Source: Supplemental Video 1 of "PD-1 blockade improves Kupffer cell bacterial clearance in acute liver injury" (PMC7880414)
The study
The authors examine how Kupffer cells, the resident macrophages of the liver, deal with bacteria in the blood of mice with and without acetaminophen-induced liver injury, and test what the PD-1/PD-L1 pathway does in this.

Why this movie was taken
It is the basic example of the intravital imaging assay, in a wild-type mouse at steady state (no liver injury). The anaesthetised mouse was given GFP-expressing E. coli intravenously, and the exposed liver was imaged by inverted confocal microscopy (x20 objective in the methods). Pseudocolours: green, E. coli (GFP); purple, Kupffer cells (injected anti-F4/80 antibody); blue, endothelium of the liver sinusoids (injected anti-CD31 antibody). Single panel, 12 frames. Recordings ran for up to 20 min after bacterial challenge; the frame interval and the exact time of each frame are not given, and no clock is visible in the frames seen. The scale bar is unlabelled, probably 50 µm as in the related images. The small colour bar at lower right is not explained.

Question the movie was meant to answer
Where are the bacteria relative to Kupffer cells and sinusoids, and does their position or association with these cells change over time?

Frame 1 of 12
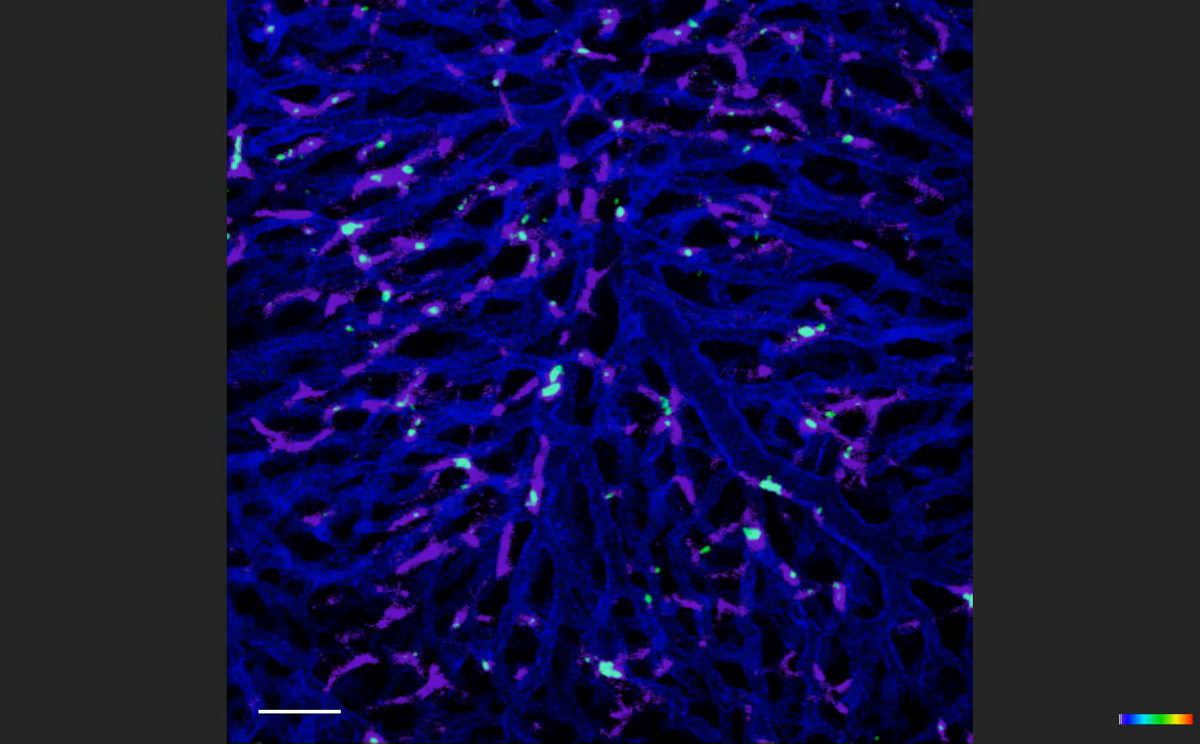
The liver is filtering bacteria out of the blood, and in this first frame much of the capture has already happened. CD31-labelled endothelium outlines a mesh of sinusoids, the slow-flow capillaries that converge here on larger, branching vessels, probably a venule. The unlabelled gaps between them are mostly plates of hepatocytes. F4/80-positive Kupffer cells lie along the sinusoids as elongated, sometimes branched bodies; from other work, they sit in the lumen with processes reaching into the flow, where scavenger and complement receptors can grab passing microbes before they are engulfed and digested.

Most GFP-positive E. coli lie on or directly against Kupffer cells rather than spread evenly along the endothelium. Several patches are far larger than a single bacterium, so some cells have probably collected many, while neighbouring Kupffer cells carry none. This uneven load may reflect differences in blood delivery or in the cells themselves. A few small GFP spots have no F4/80 signal beside them: they could be bacteria in transit, stuck to endothelium, or held by a cell outside the focal plane or poorly labelled.

Overlap at this resolution cannot separate surface binding from engulfment. The following frames will test whether the bacteria stay put, as expected of firm capture in an uninjured liver, or move on.

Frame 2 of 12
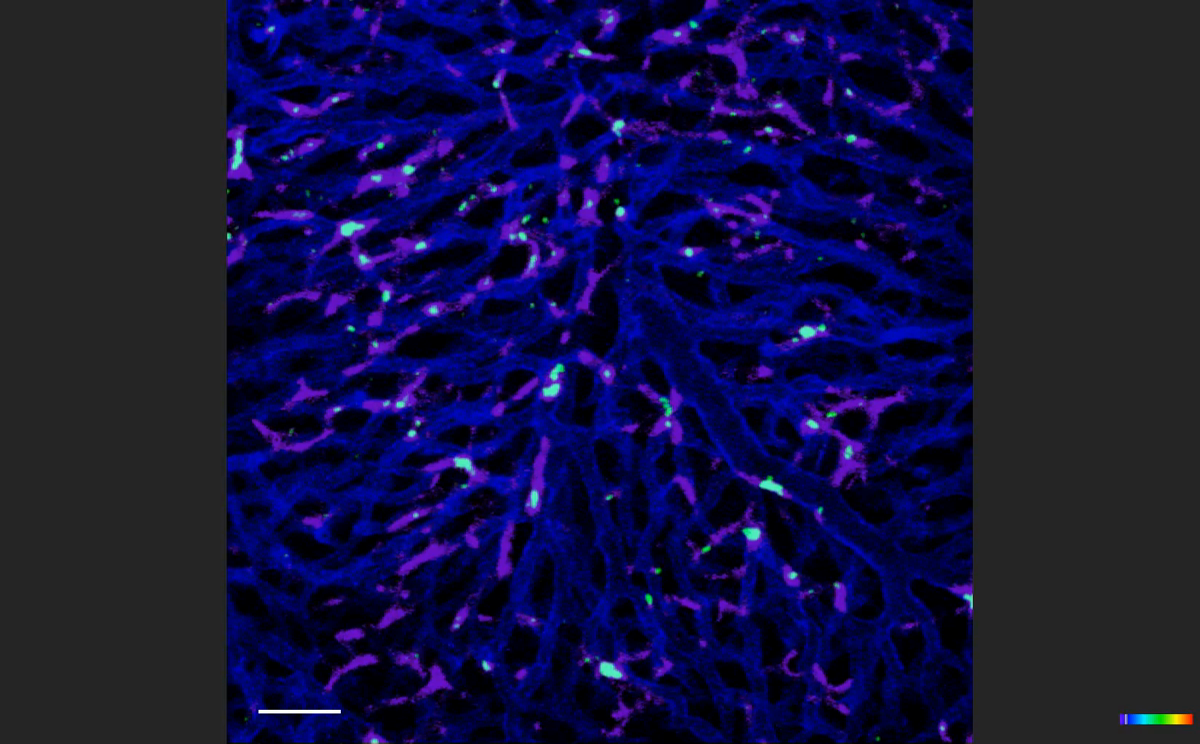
Kupffer cells are holding on to the bacteria they have caught, and a few now show bacteria that were not visible before. All the large GFP-positive clusters, including those beside the central vessels and along its branch, remain on the same cells, with no hand-over to a neighbour. Blood flow would be expected to carry unbound bacteria away between frames, so this persistence points to firm attachment or uptake, though it cannot tell the two apart. Several small spots with little F4/80 beside them also stay put, so these bacteria are probably held too.

The clearest additions are a bright GFP spot within a broad, previously bare Kupffer cell near the top of the central vessel, and a second spot on an elongated cell in the left-hand sinusoids. A weaker one appears on a bare, curved Kupffer cell, and the core of a rounded cell near the central vessel is brighter. These may be late captures, but GFP spots and some Kupffer cell outlines gained signal across the field at once, so a slight depth shift could account for part of it.

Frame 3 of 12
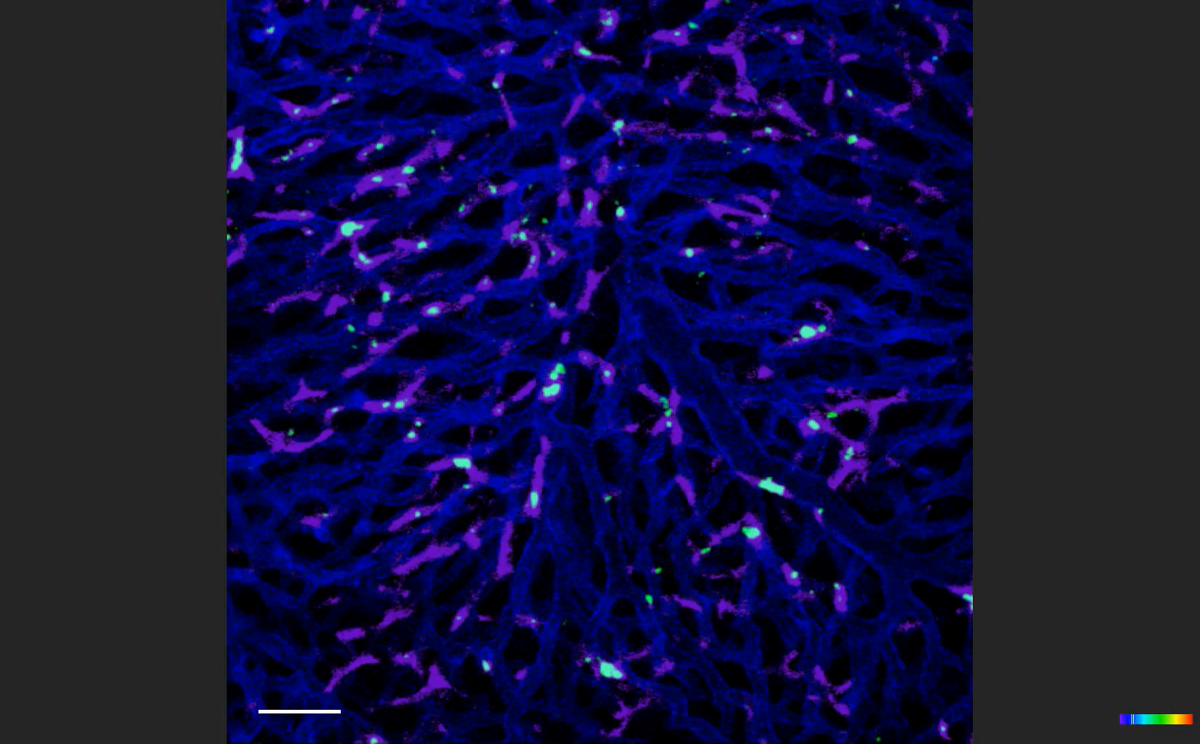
Kupffer cells keep hold of their bacteria for another interval. The large GFP-positive clusters beside the central vessels, along the branch and out in the sinusoids stay on the same F4/80-positive cells, and none passes to a neighbour. The spot first noticed on the curved, previously bare Kupffer cell is still there and slightly brighter, which makes capture by that cell more likely, although it remains a single small spot.

The weaker, more isolated bacteria are less constant. Some faint GFP spots with little F4/80 beside them have dimmed or vanished, while others, such as those near the top of the central vessel, remain. Loosely held bacteria may have been released into the flow, but the CD31 outlines and several Kupffer cell contours have also changed, so a small focal shift could explain the losses. GFP in the big clusters has not clearly faded, so the frames give no sign yet of bacterial digestion.

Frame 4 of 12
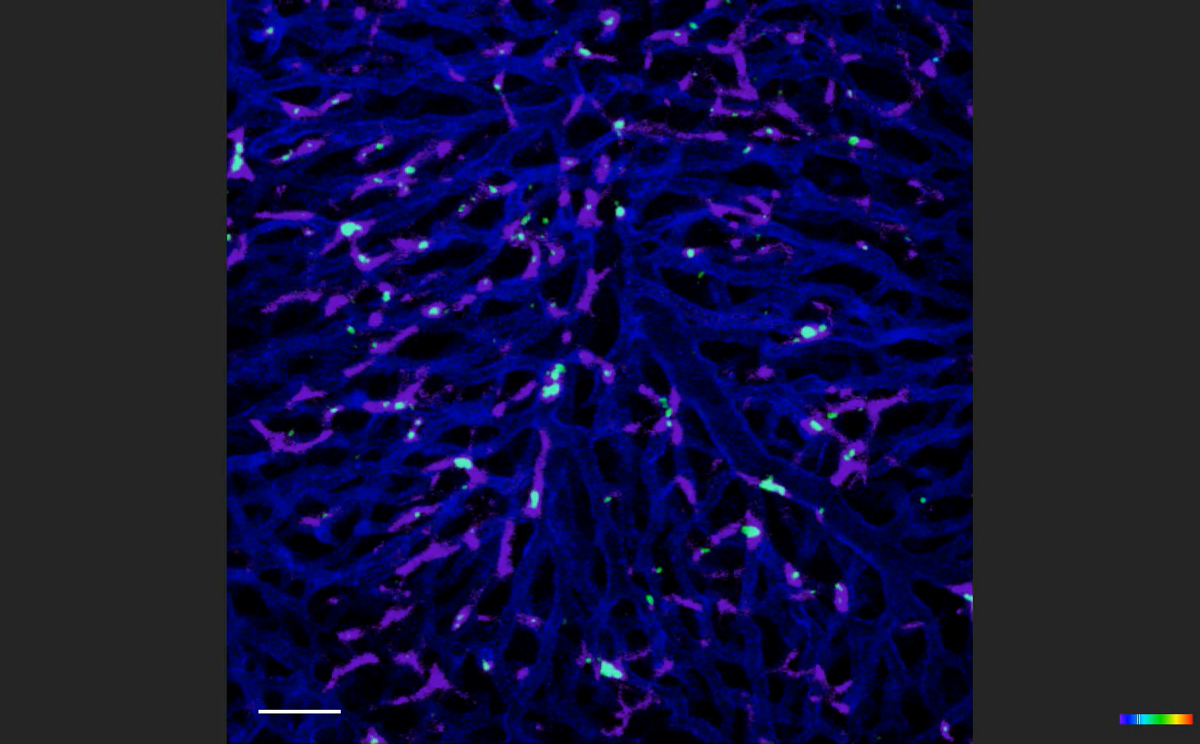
Bacterial capture remains stable: each large GFP-positive cluster stays with the same F4/80-positive Kupffer cell, including the multi-bacterium loads beside the central vessels and on the branch. These cells neither visibly crawl along the sinusoids nor pass bacteria on, as expected of resident macrophages that filter blood from fixed posts. The load on one slender cell in the upper sinusoids has begun to shift along it, by only a few micrometres since the first frame, so a held bacterium need not be completely still.

Most of the change is again among small, weakly associated spots. A bright GFP spot with no clear F4/80 beside it appears beyond the branching vessel, a faint one among the upper sinusoids brightens, and the small spot seen against a retained cluster near the top of the central vessel since frame 1 is still there. The new spot could be a bacterium arriving from the blood, but several Kupffer cell outlines have become patchier and the endothelial outlines have shifted slightly, so a change in depth is possible. Other isolated spots have now stayed put for several frames, which strengthens the case that they are held rather than drifting, though by what remains unclear.

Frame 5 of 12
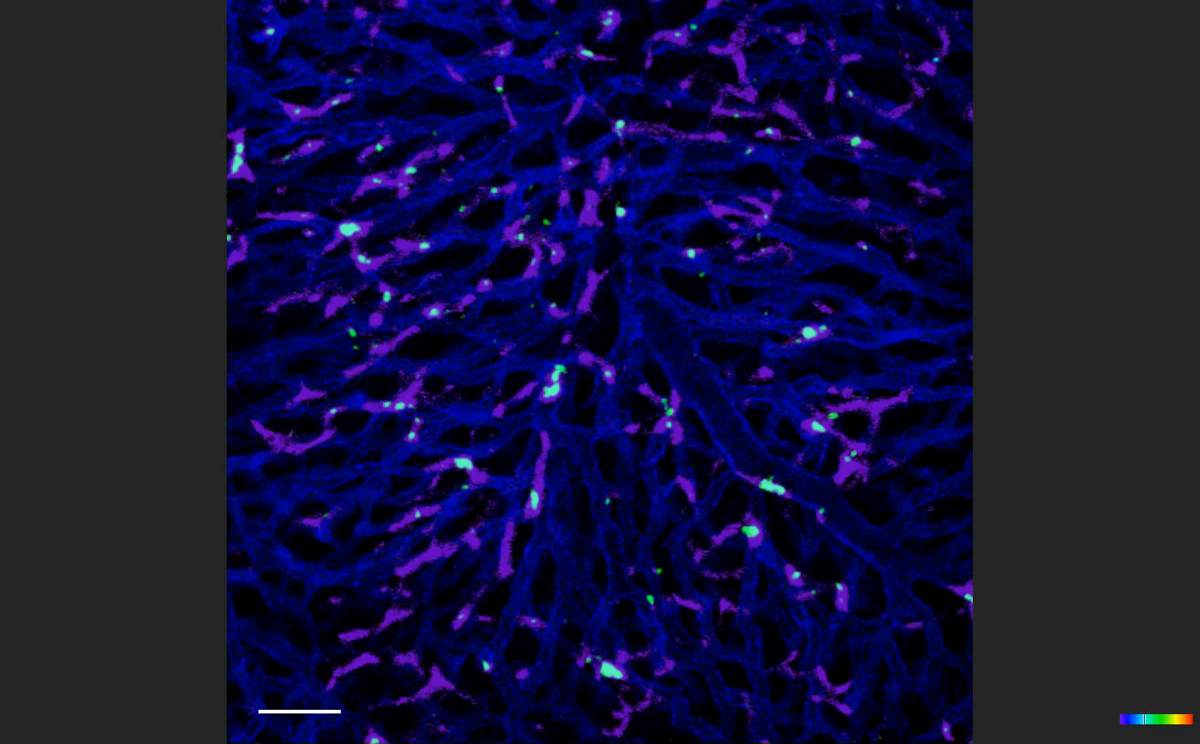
Firmly captured bacteria stay put while weakly held ones come and go, so the Kupffer cell bed now looks like a stable store with a changeable fringe. Every large GFP-positive cluster, including those beside the central vessel, on its branch and in the outer sinusoids, is still on the same F4/80-positive cell.

The fringe has changed more than before. A bright bacterium that had lain against a Kupffer cell process below the branch since frame 1 is gone, the best candidate so far for a real release. The isolated spot beyond the branching vessel, seen only last frame, has gone too, which would fit a bacterium in transit. The spot in the broad Kupffer cell near the top of the central vessel has dimmed sharply, as has one at the edge of a cell left of that vessel, and the small spot on the curved cell is fainter. Meanwhile, a faint spot beside one already held among the left-hand sinusoids is brighter. Small depth shifts could cause any of these changes, including the losses. Loss within one interval seems too abrupt to attribute to digestion.

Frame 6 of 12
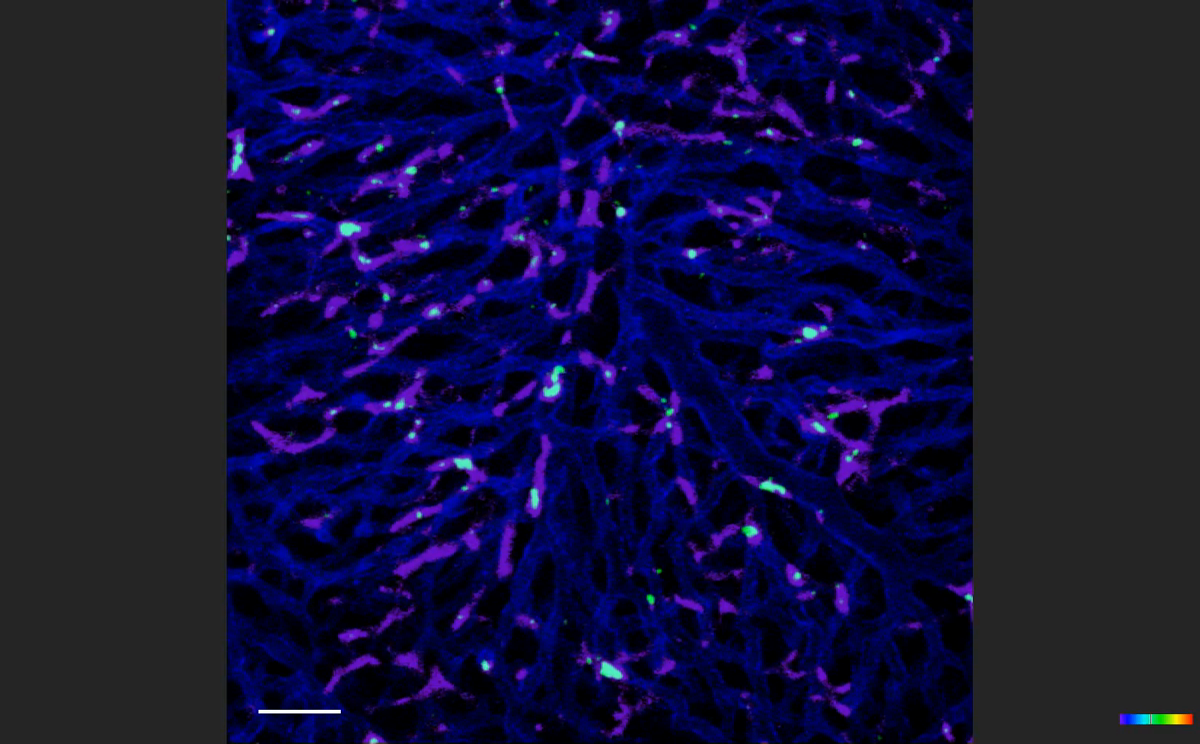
Kupffer cells still retain their bacterial loads. The large GFP-positive clusters beside the central vessel, along its branch and in the outer sinusoids stay on the same F4/80-positive cells without clear loss of signal. The lower part of the multi-bacterium cluster just left of the central vessel looks more curved, like a hook, but the F4/80 around it has not clearly increased, so nothing shows the cell drawing the bacteria further in.

On a Kupffer cell left of that vessel, a new GFP spot appears about 12 µm from the cluster the cell already carries. It could be a late capture or a bacterium separated from that cluster; a depth shift is also possible. The fringe keeps changing: the small partner of a held spot among the left-hand sinusoids is faint again, and isolated spots in the sinusoids right of the central vessel are dimmer. Spots show again at the end of a long F4/80-positive strand in the upper sinusoids and on a branched Kupffer cell below it, both of which also showed in frame 2. Their return in the same places favours bacteria moving in and out of the imaged depth over fresh contacts.

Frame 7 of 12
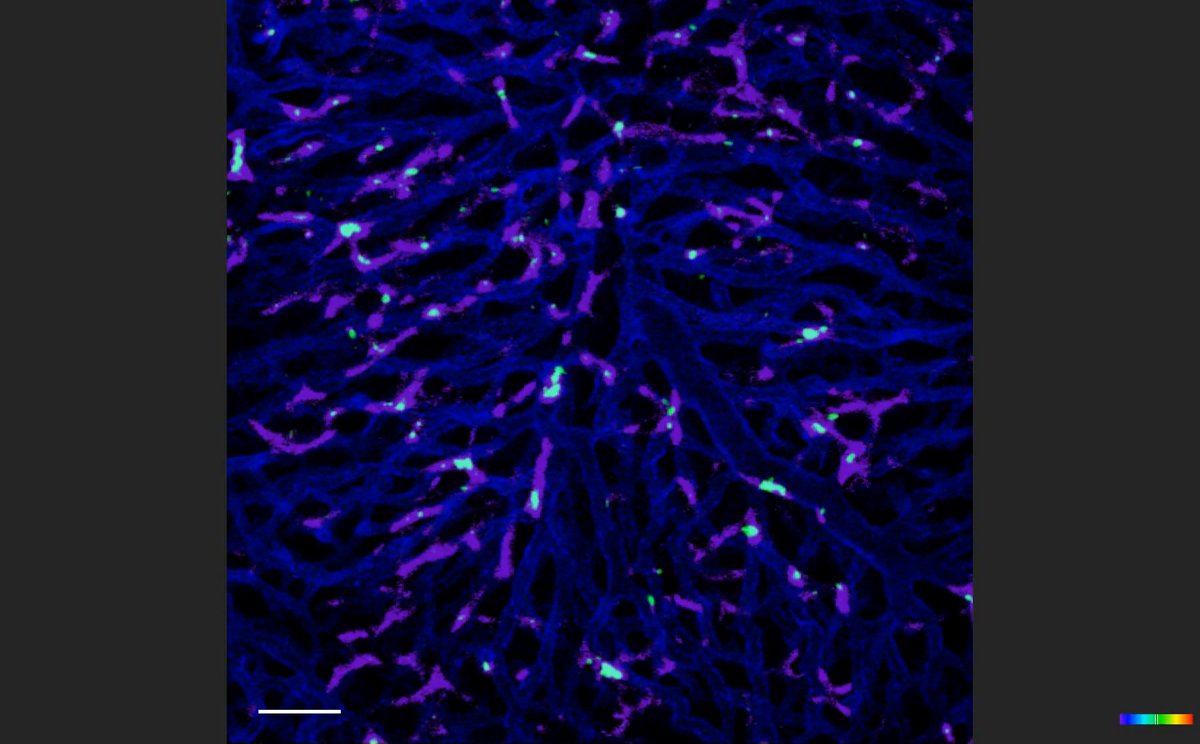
Kupffer cells keep their bacterial loads through another interval, with every large GFP-positive cluster still on the same F4/80-positive cell and no clear loss of signal. The cluster just left of the central vessel keeps its hooked lower part and a similar F4/80 surround, so its outline gives no sign of further uptake. The load on the slender cell in the upper sinusoids has moved on toward the cell's middle, now about 7 µm from where it lay in frame 1. As neighbouring clusters have hardly moved, this is probably transport along the cell, inside it or on its surface.

The new spot beside the left-hand cluster persists, which makes late capture or rearrangement there more likely than a passing contact. The spot at the end of the long upper strand also stays, while a fainter one just beyond it is gone, and the dimmed isolated spot right of the central vessel is a little clearer. Faint GFP specks show within the broad Kupffer cell near the top of that vessel, where a bright spot lay in frames 2 to 4, so they are not clearly new arrivals.

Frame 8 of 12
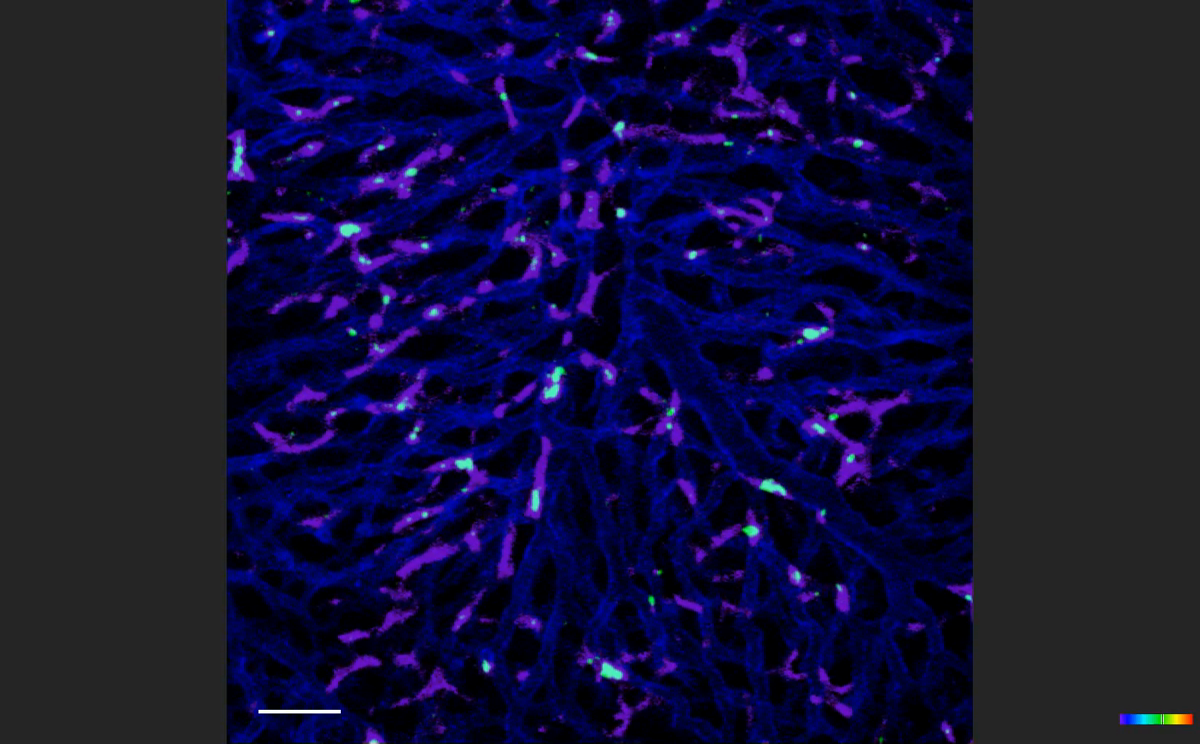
Kupffer cells continue to store what they have caught, and some rearrange it: every large GFP-positive cluster, including those beside the central vessel and along its branch, stays on the same F4/80-positive cell with no clear loss of signal. Two neighbouring bacterial spots on a Kupffer cell in the left-hand sinusoids, steady at about 7.5 µm apart until now, draw to within about 5 µm of each other. The load on the slender upper cell has also moved slightly farther along it. Both could be bacteria drawn along a process or within the cell, which the movie cannot distinguish.

Small spots differ in durability. The spot at the end of the long upper strand persists, and the curved cell's spot, never fully lost, is brighter again. The specks in the broad cell near the top of the central vessel stay faint. The second spot on an elongated left-hand cell, bright from frames 2 to 6, is now weak. The isolated spot right of the central vessel is no longer visible, so whether it was held throughout is uncertain. Bacteria without F4/80 beside them remain among the least constant.

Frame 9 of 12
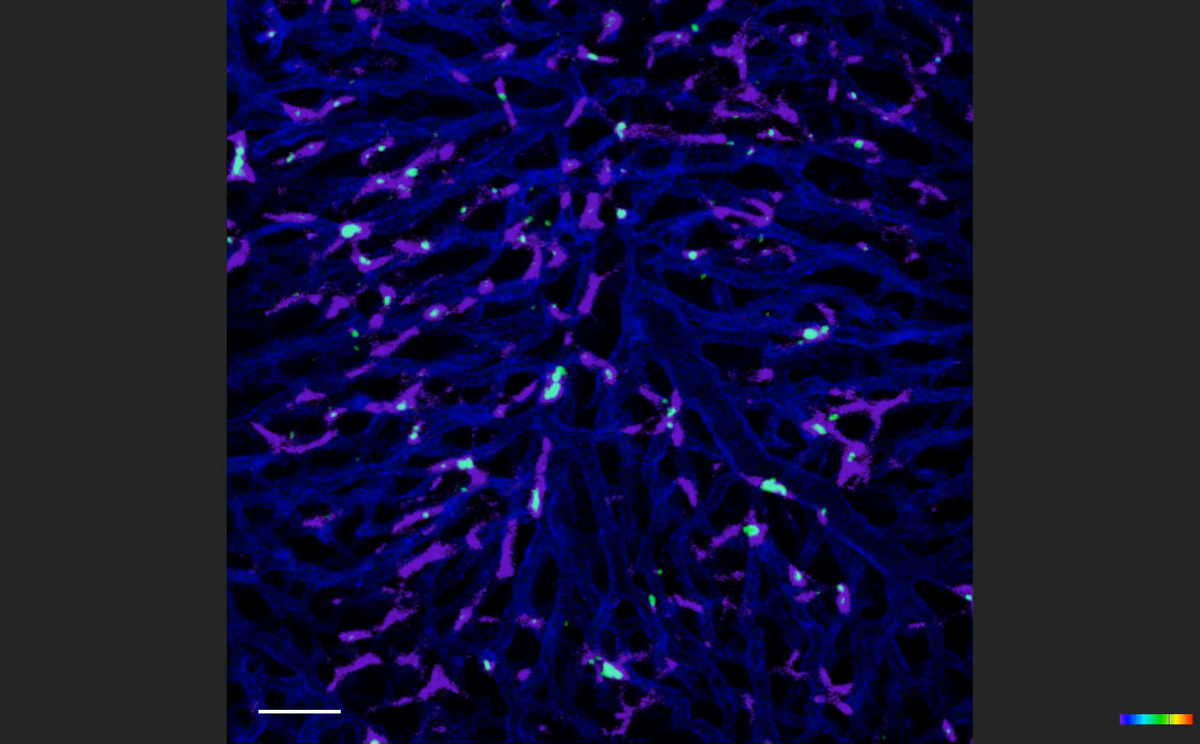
Kupffer cells still hold their main bacterial loads, with every large GFP-positive cluster on the same F4/80-positive cell and not clearly dimmer. The two spots that drew together on a left-hand cell last frame remain close, so that rearrangement was not a flicker. Turnover is again in single small spots, including some on Kupffer cells themselves. The speck in the broad cell near the top of the central vessel is dimmer, and two elongated cells in the left-hand sinusoids have each lost a spot. Release is possible.

Other changes run the opposite way. The isolated spot right of the central vessel is back in its old place, as is brighter signal from one just beyond the long upper strand. A spot on a process of the star-shaped cell beside the branch is bright again, and the partner of the held left-hand spot has returned. Return to the same place suggests that the bacteria were held throughout while the imaged depth shifted slightly, and the same shift could explain some of the losses. Two isolated spots in the lower sinusoids stay put, each touching only a small scrap of F4/80, which could be the edge of a Kupffer cell.

